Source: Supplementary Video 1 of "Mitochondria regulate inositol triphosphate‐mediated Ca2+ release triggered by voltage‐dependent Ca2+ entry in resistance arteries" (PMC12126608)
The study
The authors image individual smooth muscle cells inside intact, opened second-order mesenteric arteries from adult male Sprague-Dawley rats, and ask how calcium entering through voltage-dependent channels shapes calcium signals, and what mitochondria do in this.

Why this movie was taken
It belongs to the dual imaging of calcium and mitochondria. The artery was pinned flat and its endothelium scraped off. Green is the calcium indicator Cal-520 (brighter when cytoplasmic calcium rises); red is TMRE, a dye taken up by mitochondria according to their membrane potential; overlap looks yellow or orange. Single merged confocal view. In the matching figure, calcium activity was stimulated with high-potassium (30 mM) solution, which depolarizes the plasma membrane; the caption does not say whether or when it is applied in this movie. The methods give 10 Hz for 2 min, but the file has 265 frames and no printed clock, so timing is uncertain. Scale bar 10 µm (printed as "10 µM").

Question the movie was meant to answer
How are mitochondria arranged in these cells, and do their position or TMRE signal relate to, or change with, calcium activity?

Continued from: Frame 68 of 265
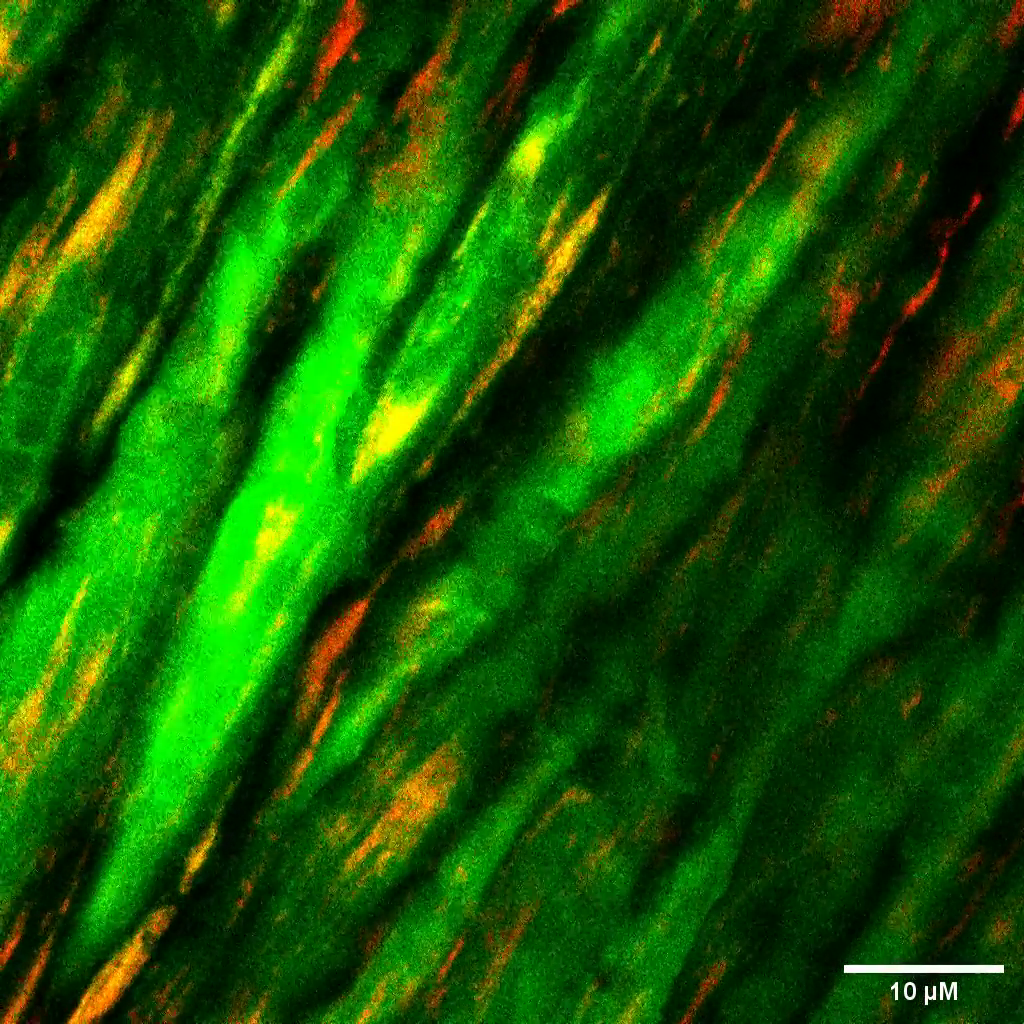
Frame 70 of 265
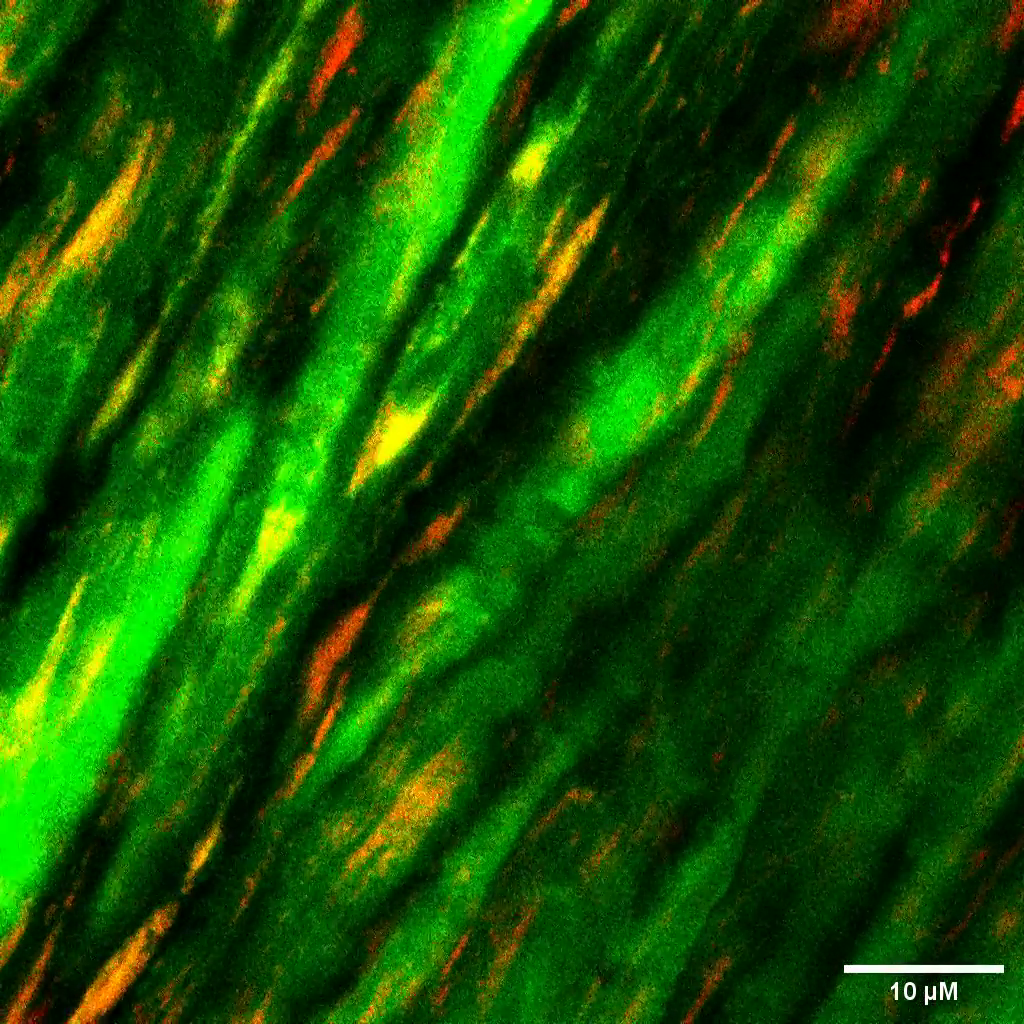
The climbing wave completes its passage through the wave cell. Its Cal-520 front advances about 12 µm farther to the edge of the view by frame 69, while the cytoplasm behind it dims. By frame 70 only the upper part is strongly active, so release travels onward as pumps and exchangers probably clear calcium behind it. The TMRE-labelled cluster it crossed keeps Cal-520, again fitting uptake.

The activity further left now resolves into at least two cells. The first dims over frames 69–70, as a narrow cell between it and the wave cell flares along about 32 µm within frame 70. Its direction of spread, if any, is unresolved. Firing of three adjacent cells in close succession could reflect coupling, since smooth muscle gap junctions can spread depolarization in rat mesenteric arteries (PMC6169741), though chance remains possible.

In the first cell, mitochondrial strands gain Cal-520 prominence as the cytoplasm dims at frame 69, and its upper strand stays raised at frame 70. That favours uptake, but the new flare confounds the lower strands. TMRE persists throughout.

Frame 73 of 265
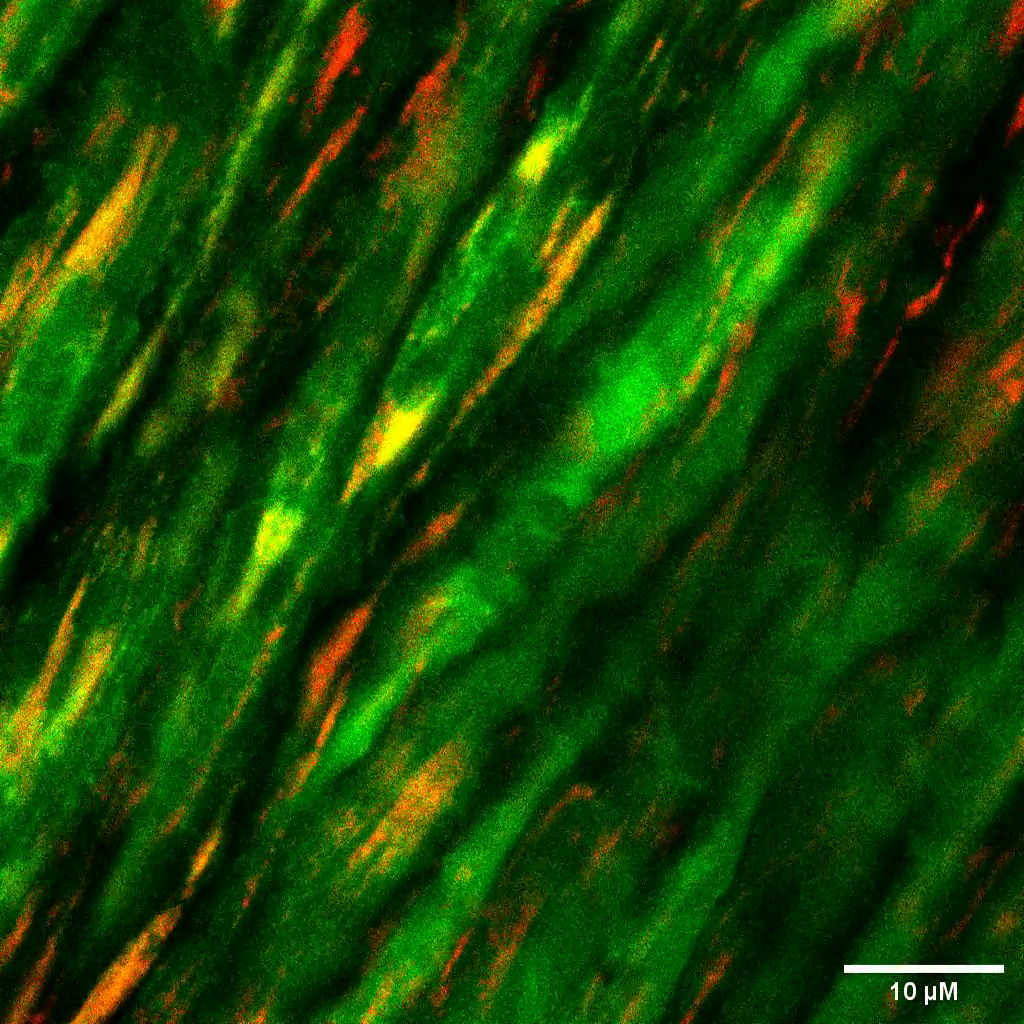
The muscle cells are clearing calcium, which exposes uneven retention by their mitochondria. The narrow flaring cell dims along its visible length at frames 71–72 and is near baseline by 73. No trailing front crosses it, so pumps and exchangers probably act throughout the cell, though saturation hides the start of the decline. The flare's origin stays unresolved.

The wave cell's upper part clears by frame 71. Its lower mitochondrial cluster keeps strong Cal-520, whereas TMRE-labelled mitochondria farther up look TMRE-dominated again, although calcium surged around them. If they belong to this cell, uptake or dye content differs along it; they could instead lie in an overlapping neighbour.

The strands in the lower-left cells give a mixed answer to the uptake test: one keeps clear Cal-520, while the other becomes mostly TMRE as the cytoplasm dims, so much of its earlier overlap was cytoplasmic. TMRE persists in both.

Above the long broad cell, a neighbour brightens weakly at its upper end at frame 72 and farther down by frame 73, so a faint transient is spreading downward.

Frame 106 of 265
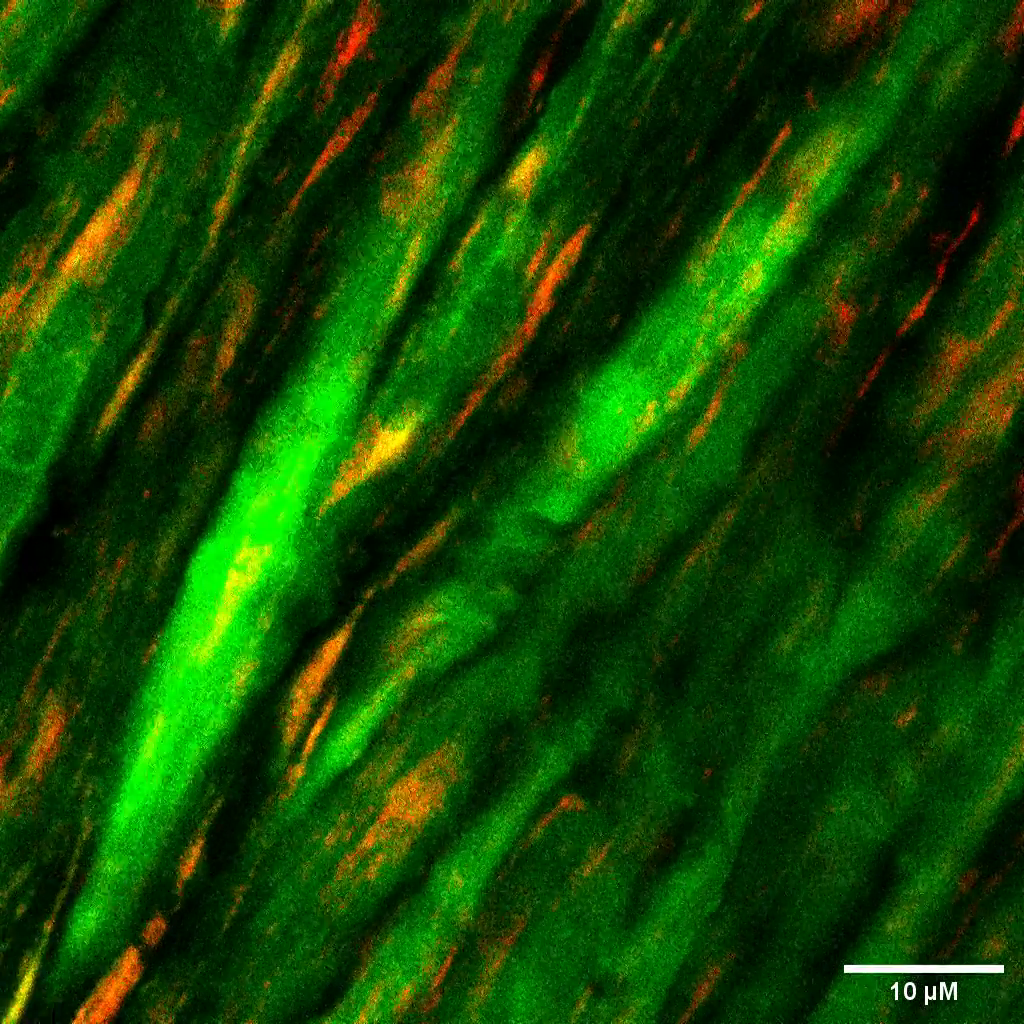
Mitochondria give their clearest sign so far of taking up calcium. A narrow cell beside the long broad cell holds a strand almost purely TMRE-labelled through frame 86, then fires, beginning at its lower end at frame 87 and involving most of its visible length by frame 89. By frame 93 its cytoplasm has dimmed, but the strand holds Cal-520 and still does, more weakly, at frame 106. A lower-edge cell fires upward at frames 89–90, and its strand repeats this, as it did after frame 54. Matrix uptake with slow efflux fits best, although slow clearance around the strand remains possible. TMRE stays bright, so no lasting depolarization follows.

The wave cell's cluster and those in the paired-cluster cell lose Cal-520 gradually while quiet, as efflux predicts. The wave cell then fires about 38 frames after its last transient, again from below: activity fills its lower half at frame 105 and passes the cluster by frame 106. Its intervals so far, about 24, 37 and 38 frames, could reflect store refilling. The cluster lies 2–3 µm farther down than when quiet, probably carried by contraction. The faint transient above the broad cell has gone by about frame 75.

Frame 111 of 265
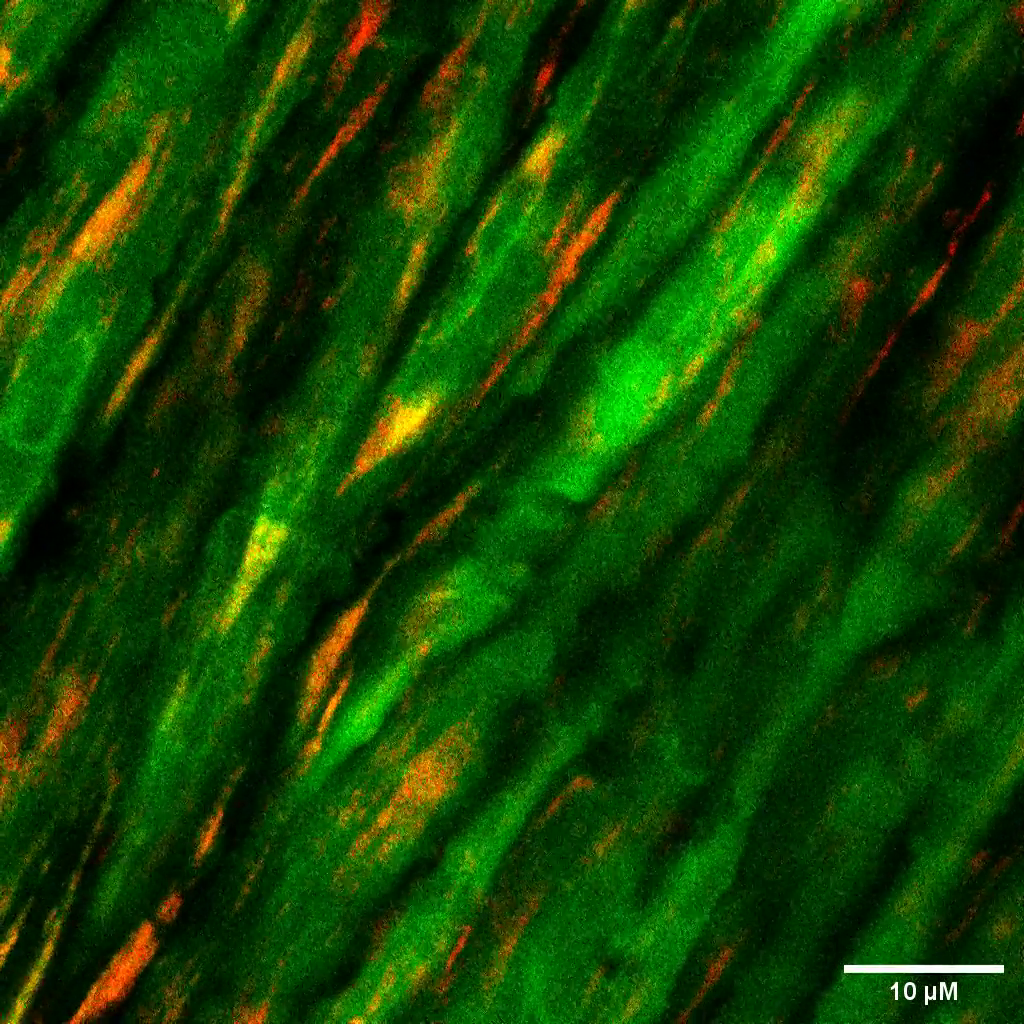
The wave cell completes another upward-travelling wave. At frame 107 Cal-520 falls along its lower half while staying high above the mitochondrial cluster. The lower cytoplasm is largely cleared by frame 108, with the upper part following by frame 109. Four recorded waves in the same direction strengthen the case for a preferred initiation site toward the lower end, probably a store region that reaches release threshold first.

The uneven mitochondrial response also repeats. The cluster and a lower strand keep Cal-520 as the cytoplasm clears, while mitochondria farther up return to mostly TMRE signal. This could reflect stronger uptake where the surge was larger, more dye in those mitochondria, or an overlapping neighbour. TMRE again shows no lasting loss.

At frame 111 a neighbour right of the paired-cluster cell lights up over about 30 µm, strongest at its upper end; its direction is unresolved. Mitochondria across several cells shift 1–2 µm upward, reversing earlier displacement, probably through relaxation or pulling by contracting neighbours.

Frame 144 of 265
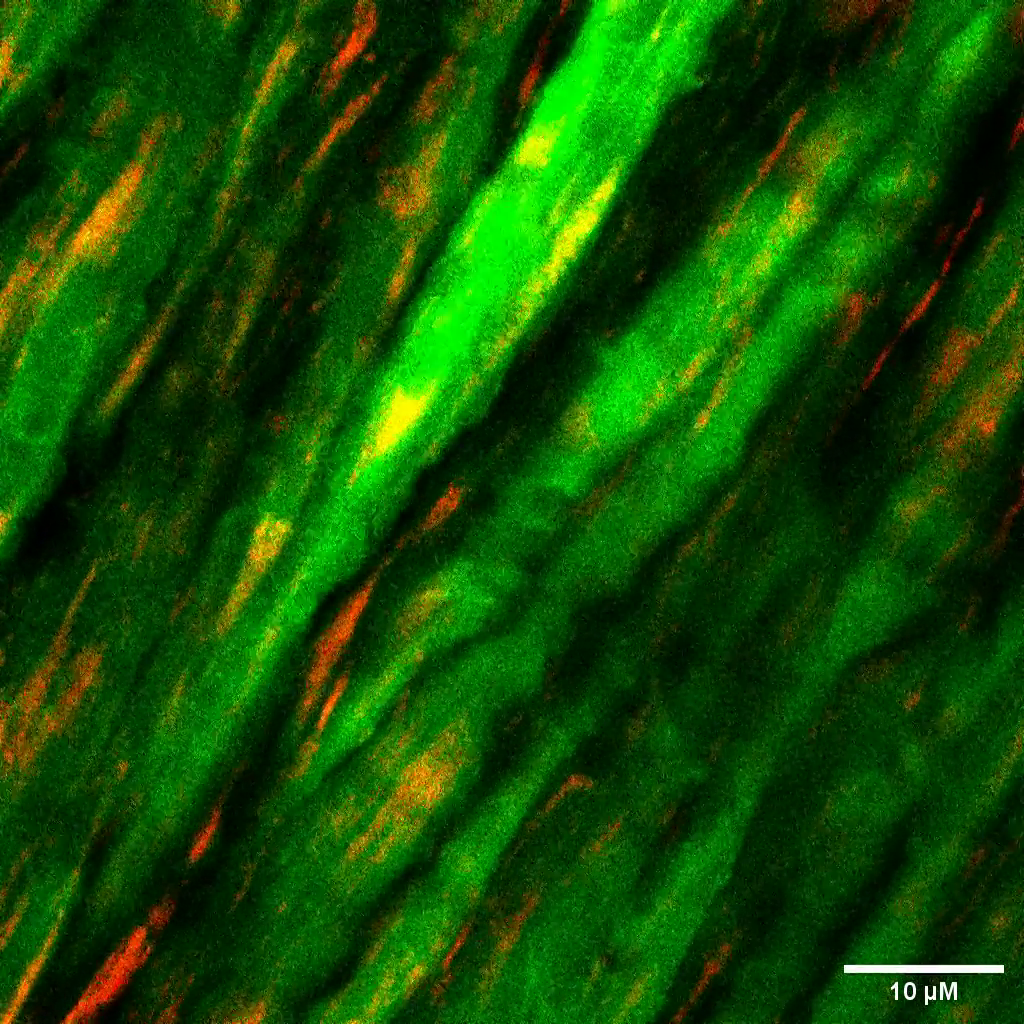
The muscle cells keep firing one after another. The narrow cell along the right edge of the paired-cluster cell fires first, brightening from its upper end at frame 142 and reaching its lower tip at frame 143. Its strand, mostly TMRE-labelled beforehand, gains Cal-520 then, as it did when this cell fired alone at frames 60–61. The paired-cluster cell follows with its third recorded transient, the first since about frame 66: its body brightens at frame 143 and saturates at frame 144 as its tail starts to fill. Near-simultaneous firing could reflect coupling or chance. The paired cell's lower cluster had kept a nearly steady Cal-520 overlap since about frame 110, suggesting a resting dye component beneath any slowly leaving calcium.

The wave cell fires again over frames 130–133, about 26 frames after its last flare, once more from below its cluster upward. By frame 139 its cluster holds no more Cal-520 than before this wave, unlike after the previous one. Incompletely refilled stores could explain a smaller surge and less uptake, although a wave after only 24 frames, at frame 30, was strong. Other left-hand cells fire briefly around frames 126–129 and 138–140. TMRE persists throughout.

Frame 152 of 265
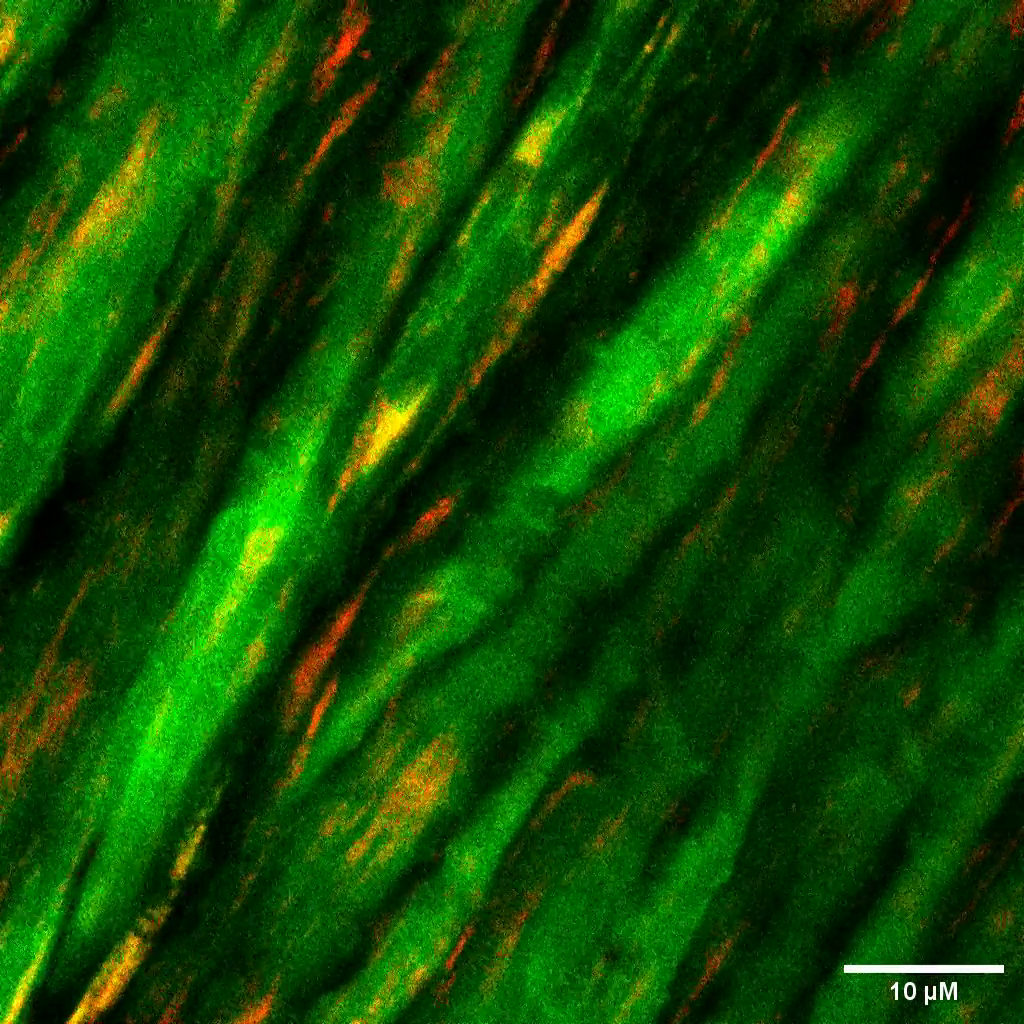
Mitochondria again outlast the calcium transients of their own cells. The paired-cluster cell's tail fills by frame 145 and its cytoplasm clears by frame 147, yet both clusters keep extra Cal-520. The right-edge strand, whose narrow cell fired at frames 142–143, also still carries raised Cal-520 at frame 152. A lower-edge cell repeats this more sharply: its lower end brightens at frame 146, it flares along nearly 30 µm at frame 147 and its cytoplasm is nearly dark by frame 149, while its previously TMRE-dominated mitochondria hold Cal-520, less strongly by frame 152. Such dark surroundings make lingering cytoplasmic calcium less likely than matrix uptake. TMRE remains visible, so they keep at least part of their potential.

The wave cell then fires again, brightening below its cluster at frame 151 and past it by frame 152, again upward. Its recorded intervals have been about 24, 37, 38, 26 and now 20 frames, so firing is irregular rather than clock-like. Cal-520 is not yet saturated; partly refilled stores could give a smaller surge, but the wave may still be growing.

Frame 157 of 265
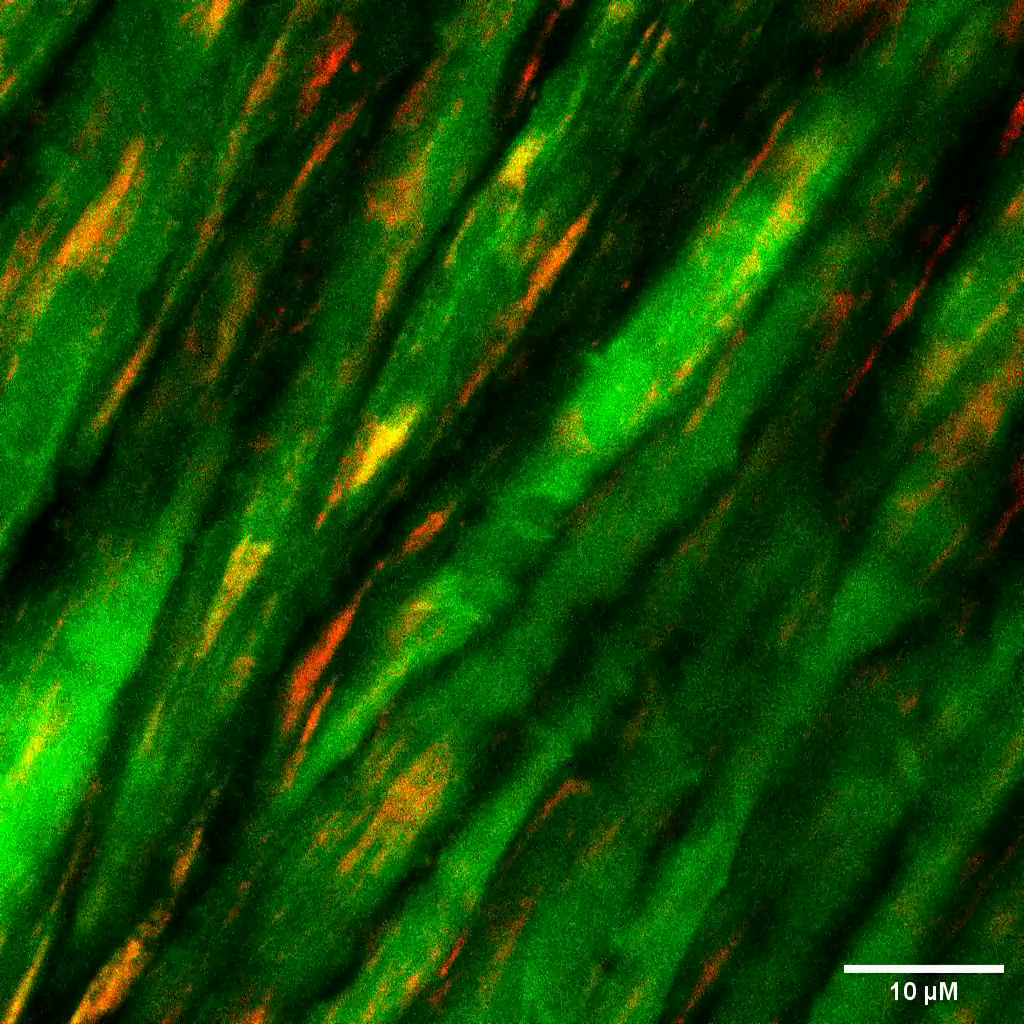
The wave cell completes another upward calcium wave. Its Cal-520 front passes the mitochondrial cluster by frame 153 while the lower cytoplasm dims, and most of the cell has cleared by frame 155. The rise is clearly smaller than at frames 30, 67 or 105. A short interval with partly refilled stores could explain that, but the strong wave at frame 30 also followed a short interval, so dye loss or a general weakening is as plausible. The cluster's Cal-520 falls back to its level before the wave by frame 155, so this smaller surge leaves no detectable retention there, and its remaining overlap is probably resting dye.

The neighbour to its left then fires, starting at its lower end at frame 156. By frame 157 the front has climbed at least 13 µm, favouring regenerative store release. Firing so soon after the wave cell could reflect coupling or chance. Its mitochondria, largely TMRE-dominated beforehand, are now engulfed, so only clearing can test uptake.

Mitochondria in the upper cells slide about 2 µm downward, those lower less, probably through contraction. TMRE persists.

